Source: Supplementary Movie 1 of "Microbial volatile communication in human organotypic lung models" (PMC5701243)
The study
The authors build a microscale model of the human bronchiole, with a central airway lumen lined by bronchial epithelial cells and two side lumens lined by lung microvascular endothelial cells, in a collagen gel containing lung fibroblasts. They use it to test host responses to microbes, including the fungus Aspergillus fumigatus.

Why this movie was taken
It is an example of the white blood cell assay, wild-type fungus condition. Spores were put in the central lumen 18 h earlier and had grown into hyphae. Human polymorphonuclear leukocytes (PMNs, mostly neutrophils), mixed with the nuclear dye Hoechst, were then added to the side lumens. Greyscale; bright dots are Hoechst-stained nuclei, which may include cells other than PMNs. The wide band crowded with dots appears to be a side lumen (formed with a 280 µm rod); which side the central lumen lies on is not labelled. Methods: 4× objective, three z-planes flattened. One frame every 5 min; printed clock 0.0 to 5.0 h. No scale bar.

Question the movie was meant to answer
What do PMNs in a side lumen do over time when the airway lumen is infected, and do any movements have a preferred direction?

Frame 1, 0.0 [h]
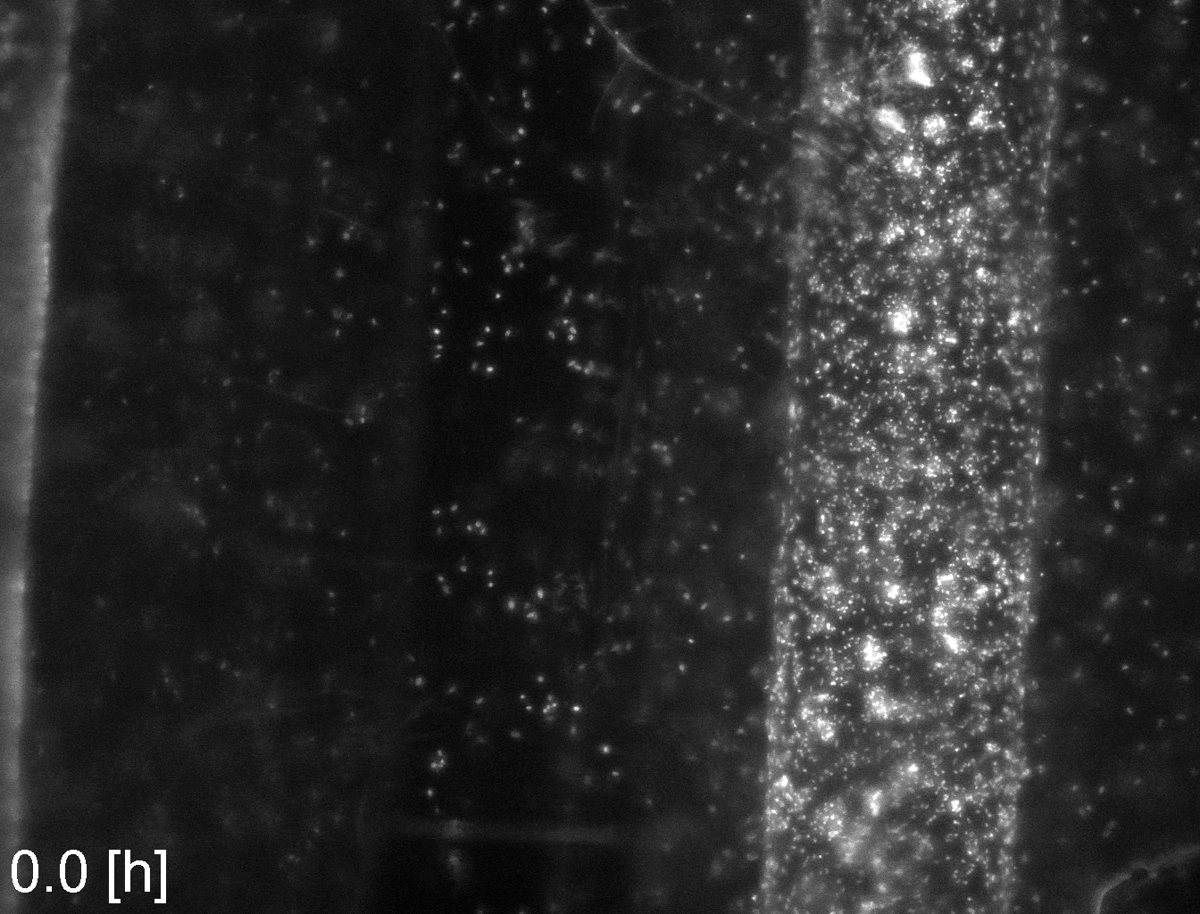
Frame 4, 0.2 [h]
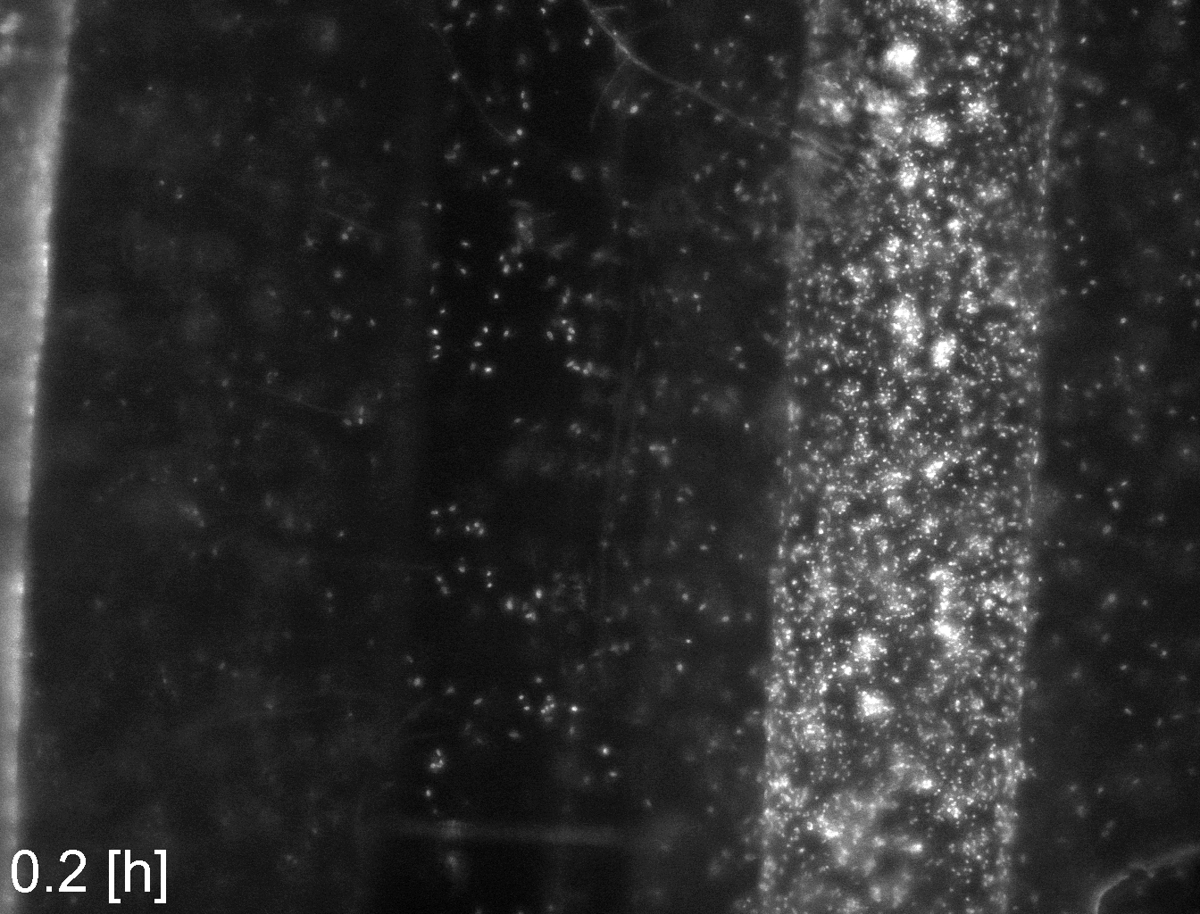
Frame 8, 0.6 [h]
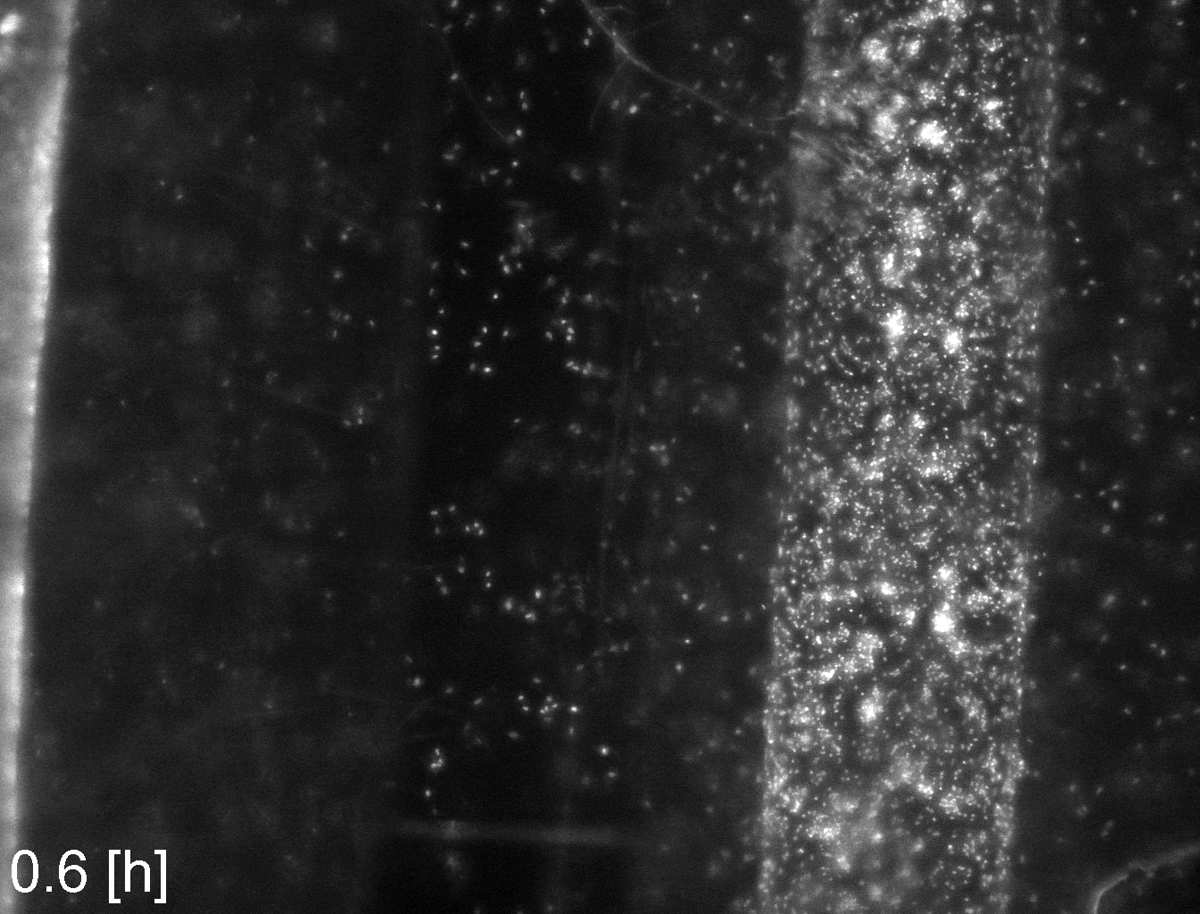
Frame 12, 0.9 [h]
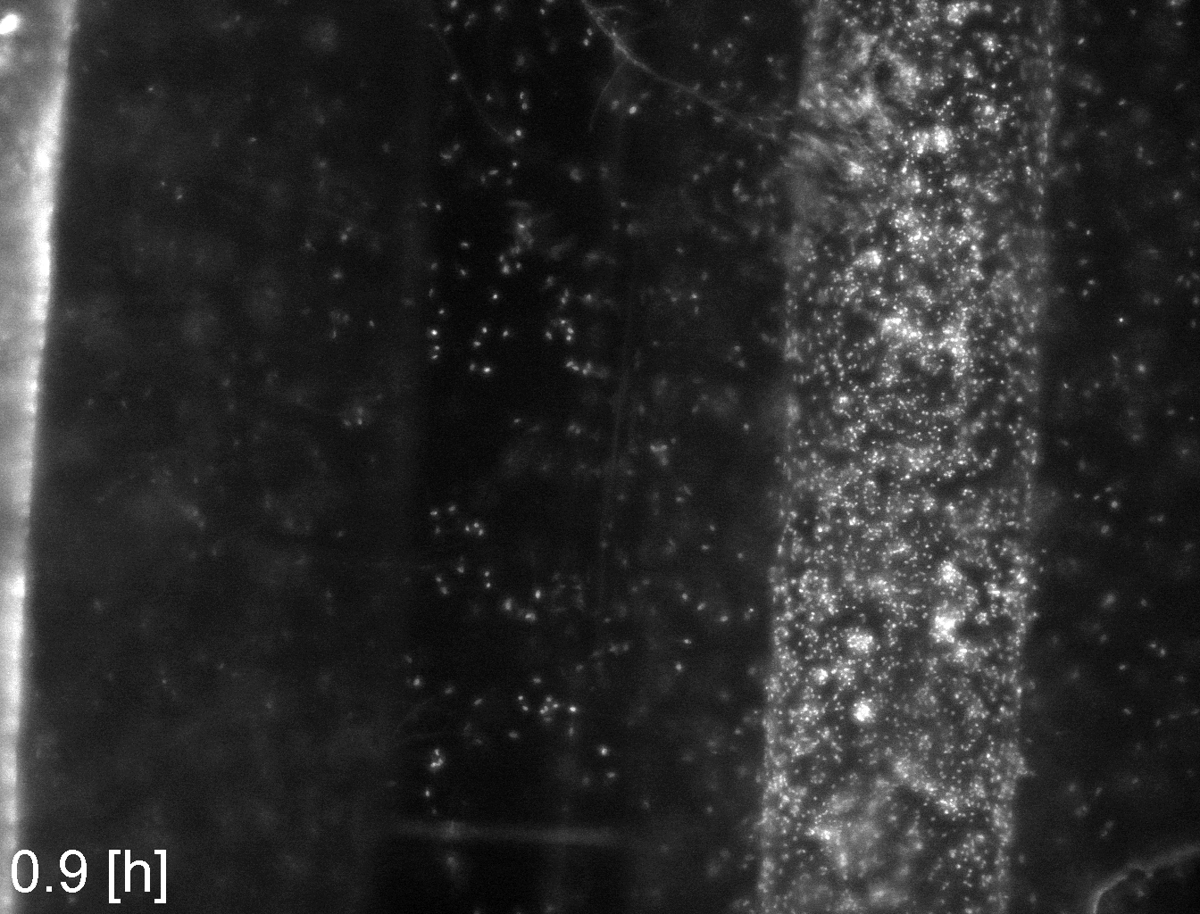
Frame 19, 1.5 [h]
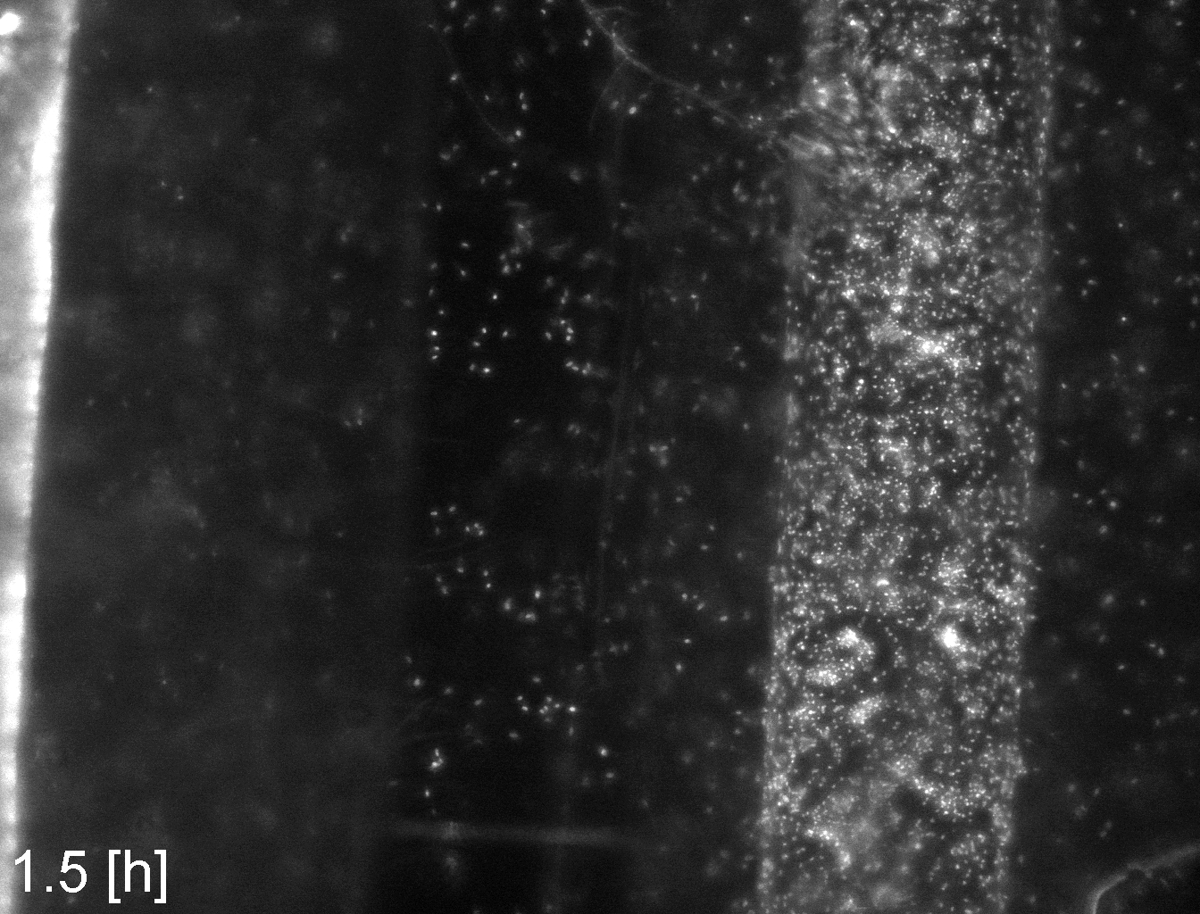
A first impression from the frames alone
A streaked, relatively nucleus-poor zone inside the vessel precedes PMN exit and sharpens as it proceeds. Seen: faint streaks and a hazy patch with few resolved nuclei already lie behind this wall in the first frames, before any separate nucleus is seen outside. The streaks sharpen and converge on the filament, most clearly after about 3.8 h. The notes treat the late streaks but not this early zone. Inference: hyphae may already have entered the vessel, or the endothelium may be pulled or detached there. PMNs trapped and elongated at a breach, or extracellular DNA from neutrophils, would also fit, since Hoechst stains DNA. The early presence suggests the gateway was prepared before the PMNs acted.

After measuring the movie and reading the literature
Aligned streaks mark a white-cell exit site
At one site in one fungus-infected lung-vessel model, aligned streaks lie just inside the vessel wall where a thread, possibly fungal, meets it, already at the first frame and before white cells accumulate outside, but some movement is already under way there, so it is not shown that the streaks came first or what they are.

At one site in one device, neutrophils collect outside the side vessel where a branched thread, possibly a hypha, meets the wall facing the infected airway. The first reader saw streaks just inside this wall from the start, and inferred that the gateway was prepared before the neutrophils acted.

The streaks are real and early. Their coherence exceeds 27 of 27 separate boxes in the rest of the vessel in all six time windows, including frames 1-3 (0.192, highest control 0.173), though the box was chosen after seeing them and early values depend on its placement (0.10-0.235). Near the wall they run at 24-25 degrees, the thread at 29; none of 132 small control boxes is both as coherent and so aligned.

The rest is weaker. Sharp round nuclei are sparse, but a looser count finds no deficit and total Hoechst light is ordinary: cells may be elongated or out of focus. Coherence peaks near 1 h rather than sharpening after 3.8 h, and the early pattern does not persist better than texture elsewhere (0.32 against 0 to 0.57). 

The claimed order is not established. New nuclei outside accumulate from about frames 9-13, and neighbouring strips become active later, but the strip facing the zone already shows twice the usual movement in frames 1-10, with sharp dots outside at frame 1. The zone brightens by a third, yet so does the wall just above it; only the three upper airway-side boxes of 22 gain appreciably.

My preferred reading, at about 40%, is that the thread contacts or distorts the wall and neutrophils occupy the resulting furrows. Neutrophils already crawling through an open exit (30%) or a casting fold (20%) fit nearly as well. A bare thread as faint as the outside filament is disfavoured: synthetic lines of that brightness did not raise coherence, which also means that this measure cannot exclude faint threads elsewhere. The authors place hyphae 'nearly' at the side lumens at 18 h, and Fig. 2b agrees. DNA nets are unlikely for the early streaks.

Cause is untested: there is no image before neutrophil loading, no fungal or endothelial label, and no control movie. Movie 2 is a crop of the same site. The paper prints the site in Fig. 3c without comment; Supplementary Fig. 4 plots only migration fractions. Pre-marked exit spots are known at single endothelial junctions (PMC8437435). What remains new is one fungus-associated site with unproven order: a modest lead.

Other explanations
1. PMNs already crawling and elongated at an open exit, about 30%. For: strip activity 2.9 vs 1.3-1.6 from the start, streaks as bright as cells, streak pattern no more persistent than elsewhere. Against: kymograph shows a steady band 0-20 px inside the wall; streaks 7-8 px wide, nuclei 4 px. 
2. Fold, scratch or gel defect in the wall from casting, about 20%. For: there at frame 1, within a longer hazy wall stretch to y about 270. Against: oblique, and aligned with the filament. No pre-loading image to decide. 
3. Extracellular DNA, about 5% for the early streaks; possible in later brightening. Published NETs on A. fumigatus are visible only after about 120 min (PMC2861696), but the time from loading to frame 1 is unknown. The brightening extends above the zone, which does not single out DNA at the streaks. 
4. Defocus alone, about 5%. Fine/coarse ratio is lowest in the zone (0.51 vs 0.61-0.79), so it may explain missing sharp nuclei; blur does not align texture.

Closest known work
Nearest opened: PMC8437435 (passages). Endothelial ruffles present before PMN adhesion mark the spot where neutrophils cross. Same: a site marked before exit. Different: single junctions, sterile cytokine-stimulated endothelium under flow, quantified, no fungus. Left as new: only an aligned, tissue-scale streak zone where a filament meets the wall, at one site and with order unproven. 
PMC5701243 (opened by passages and figures): prints the site, does not describe it. 
PMC2861696 (opened by passages): NETs on A. fumigatus after about 2 h. 
PMC5261818 (opened by passages): neutrophils swarm on hyphae and form NETs in channels; no endothelial exit site in passages read. 
PMC11251947 (opened by passages): extravasation from an endothelial lumen in collagen; counts cells, no such zone in passages read. 
PMC10407253, PMC9827561, PMC9672103: abstracts in search only; exit hotspots from earlier neutrophils, ICAM-1 patches, mast cells. 
Eight searches returned no report of such a zone at a hyphal contact.

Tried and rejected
Withdrawn from my first draft: 'streaks precede clear exit by about an hour' (strip already active); 'brightening unique to this zone' (box above rises as much); 'lack of streaks elsewhere' as a firm negative (synthetic lines up to amplitude 30 hardly detected). Movie 2 as replicate: same site. Outward wall bulge: edge tracing broken by neighbouring cells. Texture persistence: lag-1 0.59 to 0.88, control mean 0.56 to 0.83; early-late also unremarkable. Loose spot count: no deficit. Clean fan: sub-box angles scatter away from the wall. Strip activity is high in frames 1-10 also at far-wall y 220, 540 and 740 (2.9, 4.1, 3.1), so early wall movement is not special to this site.

